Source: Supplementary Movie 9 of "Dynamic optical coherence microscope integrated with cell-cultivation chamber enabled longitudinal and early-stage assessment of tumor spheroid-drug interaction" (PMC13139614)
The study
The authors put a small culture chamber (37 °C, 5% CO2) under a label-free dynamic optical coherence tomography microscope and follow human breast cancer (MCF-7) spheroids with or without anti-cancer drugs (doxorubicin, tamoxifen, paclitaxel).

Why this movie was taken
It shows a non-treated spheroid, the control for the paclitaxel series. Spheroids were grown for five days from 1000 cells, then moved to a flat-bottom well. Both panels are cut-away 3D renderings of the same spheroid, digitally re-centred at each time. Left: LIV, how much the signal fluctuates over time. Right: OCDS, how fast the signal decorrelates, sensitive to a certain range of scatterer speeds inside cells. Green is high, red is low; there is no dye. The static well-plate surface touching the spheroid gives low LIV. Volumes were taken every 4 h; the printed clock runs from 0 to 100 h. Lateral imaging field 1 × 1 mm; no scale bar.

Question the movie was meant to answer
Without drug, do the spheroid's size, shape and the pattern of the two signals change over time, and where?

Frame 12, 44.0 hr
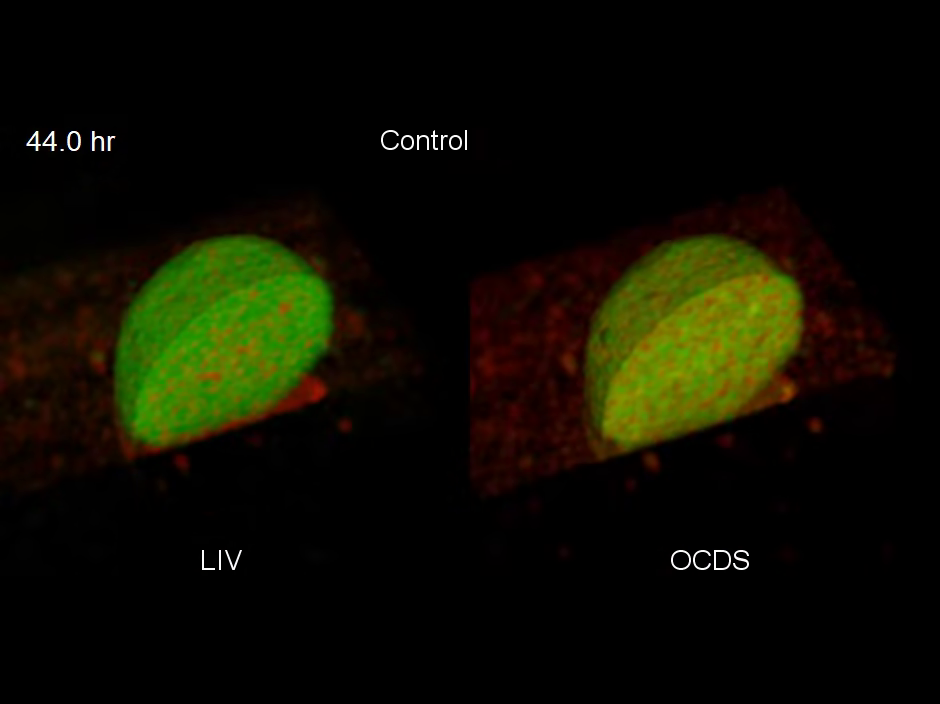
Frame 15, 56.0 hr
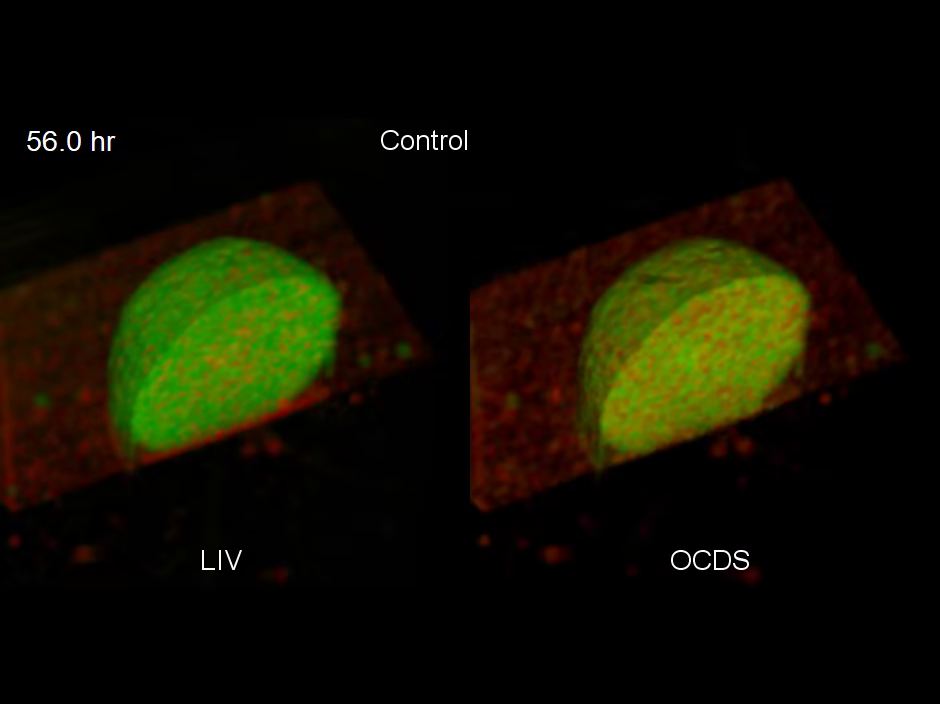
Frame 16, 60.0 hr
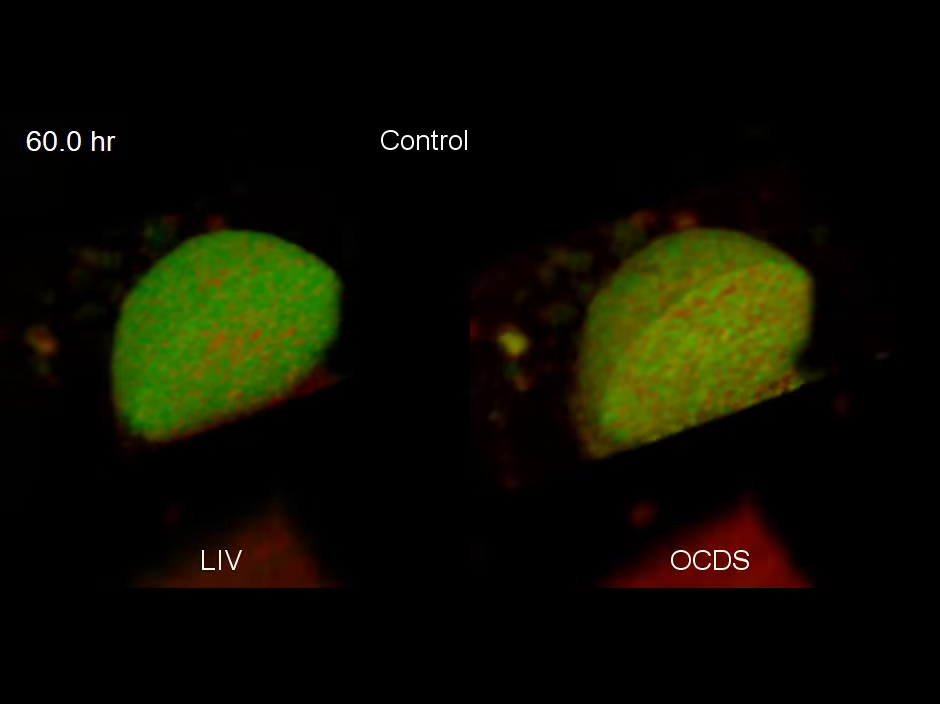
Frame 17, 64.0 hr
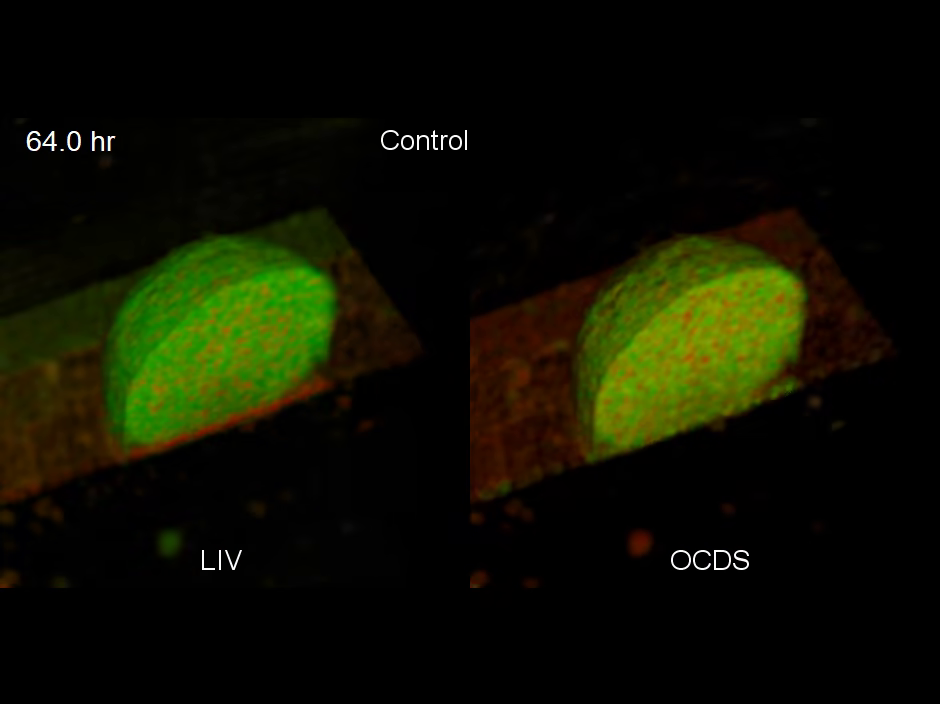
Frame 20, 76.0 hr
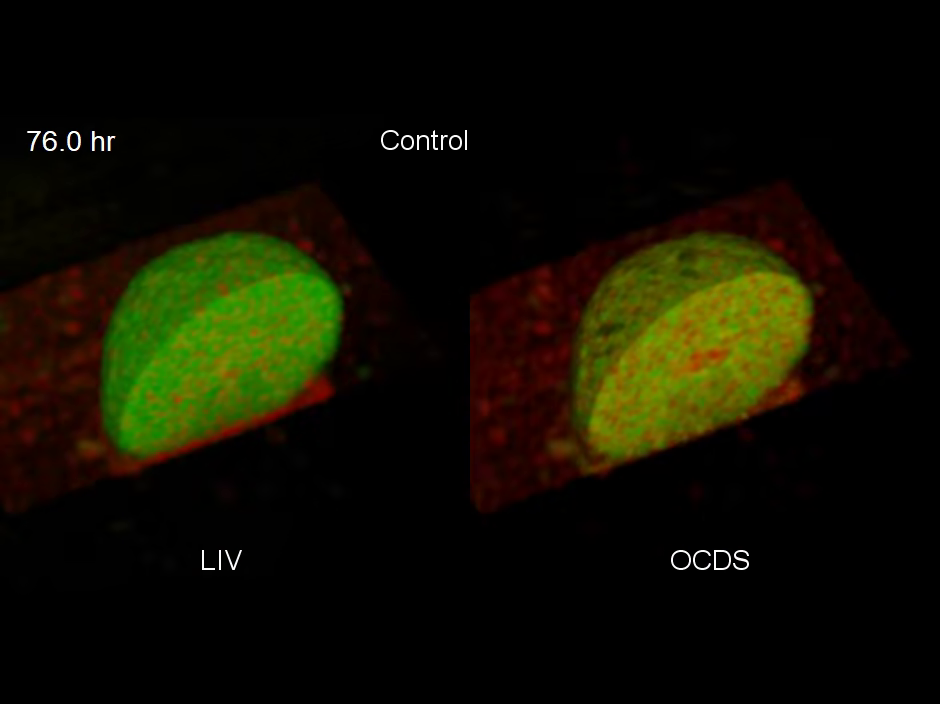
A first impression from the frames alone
Centre reverses from the lowest-LIV to the highest-LIV part of the cut face. Frames: low-LIV grains gather in the middle at 40-60 h, with small dense patches at 44 h. At 92-100 h the middle has lost those grains as the low-OCDS core enlarges. Knowledge: poor oxygen and nutrient supply can slow metabolism before cells die. Inference: cells may pass through two states, a quiet one with weak fluctuation and then one of strong, fast fluctuation as ATP-dependent transport and cell structure fail. A single LIV time point would then be ambiguous, because a non-monotonic course gives the same value before and during damage.

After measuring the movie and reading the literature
Quiet spheroid centre turns into its most fluctuating part
In one untreated breast-cancer spheroid the middle fluctuates less than its surroundings for most of three days and then, over the last day of filming, becomes its most strongly fluctuating part; the authors already report this end state and link it to cell death, and three other untreated spheroids measured did not do this.

The reversal is real in this movie, but it occurs in 2 of 6 movies and in 1 of 4 untreated ones, and its end state is already in the paper. Tests of cause (dead-cell stain, oxygen, registered volumes) could not be run.

I fitted the cut face in each frame and compared display hue at the centre with a surrounding ring. The centre was lower in LIV almost from the first day, not only at 40-60 h: in 14 of 15 frames up to 56 h it lay at or below the 1st percentile of random discs, though at 60, 64 and 80 h it was not separable from chance. On the final core the difference from the ring was -0.12 at 40 h, near zero at 84-88 h, +0.08 at 92 h and +0.15 at 100 h. Low-LIV pixels went from 12-26% at most times to none. OCDS there fell to 0.20. The core is bright, so it is not a noise patch, and en face sections agree. The rise rests on two frames, and the display saturates below mean LIV, so its size cannot be read.

It repeats in the 0.1 uM paclitaxel movie at 96-100 h. It does not in three other untreated movies, where the core has low or falling LIV as OCDS falls. Nor is it clear in a second control of the same series. So it is not the usual course of an untreated spheroid.

The best reading is early necrosis, with released material moving faster than the OCDS window. The authors say so: Fig. 5 arrows the core, and Fig. S9 shows high aLIV and swiftness from the same data. The nearest earlier paper, PMC10505213, gave the same signature in HT-29 cores and showed such motion is fast.

What I did not find stated, in the passages read, is the history: a quieter centre first, and the opposite course in other controls. The 2023 paper proposed high fluctuation early in death and low later; these two spheroids add a low-LIV phase before. Whether that phase is slowed metabolism, or ATP failure drives the change, is untested; OCDS was near normal then. The reader's caution about single LIV values holds for these two spheroids.

Figs. 3, 4, 7, 8 and S1, S2, S4-S6 were not viewed; I used the control movies of Figs. 3, 4 and 7 instead. A dead-cell stain at 80, 90 and 100 h, with LIV in dB2 by shell in every control, would decide it.

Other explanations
1. Noise or attenuation in the core (about 5%): against, the core is brighter than the rest and present en face. A depth effect on the milder early minimum is not excluded. 2. Shifted cut plane or re-centring (about 5%): against, LIV and OCDS change in one place, and a second spheroid does the same; unregistered, so not fully excluded. 3. Colour scale alone (about 5%): saturation hides the size of the rise, but low-LIV pixels going from 12-26% to 0% lie below saturation. 4. Batch or culture condition (can hold together with necrosis; alone about 15%): both reversing movies are from the PTX series, all three non-reversing controls are not. But the second PTX-series control in Fig. S7 does not clearly reverse, so series alone does not decide it. Size is not an obvious cause: fitted face half-lengths at 100 h are 133 px here, 137 in MOESM1 and 128 in MOESM5. 5. The order proposed in 2023, high LIV early in necrosis and low LIV later: could be the next stage here, but does not cover the low-LIV phase before; MOESM1 shows low LIV from 12 h (OCDS 0.48 vs 0.55) and never a high-LIV core.

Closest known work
PMC13139614 (source, opened): nearest; same core, same end state, same mechanism. PMC10505213 (opened): HT-29 control cores high LIV with low late OCDS, MCF-7 cores low in both; dense sampling shows both are fast; proposes high LIV = recent death, low LIV = advanced death. Same signature and reading; differs in cell line, in comparing separate spheroids, and in the order. PMC8606131 (opened): MCF-7 core low in LIV and OCDS; no late rise in the passages read. PMC10858208 (opened): MCF-7 control cores low in both, growing, matching dead-cell stain; under 1 and 10 uM PTX the red core in LIV and OCDS found on days 1 and 3 is gone on day 6, in different spheroids. Left as new: only the within-spheroid low-to-high LIV course and its contrast with other controls. Searches in checks gave no other such report; the aLIV/swiftness paper was not found in the open collection.

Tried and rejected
Noise or low signal (core brighter); cut-plane shift (Fig. S3 en face); chance clustering of grains (random discs; not rejected at 60, 64 and 80 h); a general feature of untreated spheroids (rejected, 3 of 3 others); size (similar faces). Fits are poor in dim frames 2, 5, 16, 22 here and in a few frames of the other movies (e.g. MOESM1 frame 6, MOESM5 frame 4). The same measure finds strong low-LIV cores in MOESM1, so it can detect the opposite case.

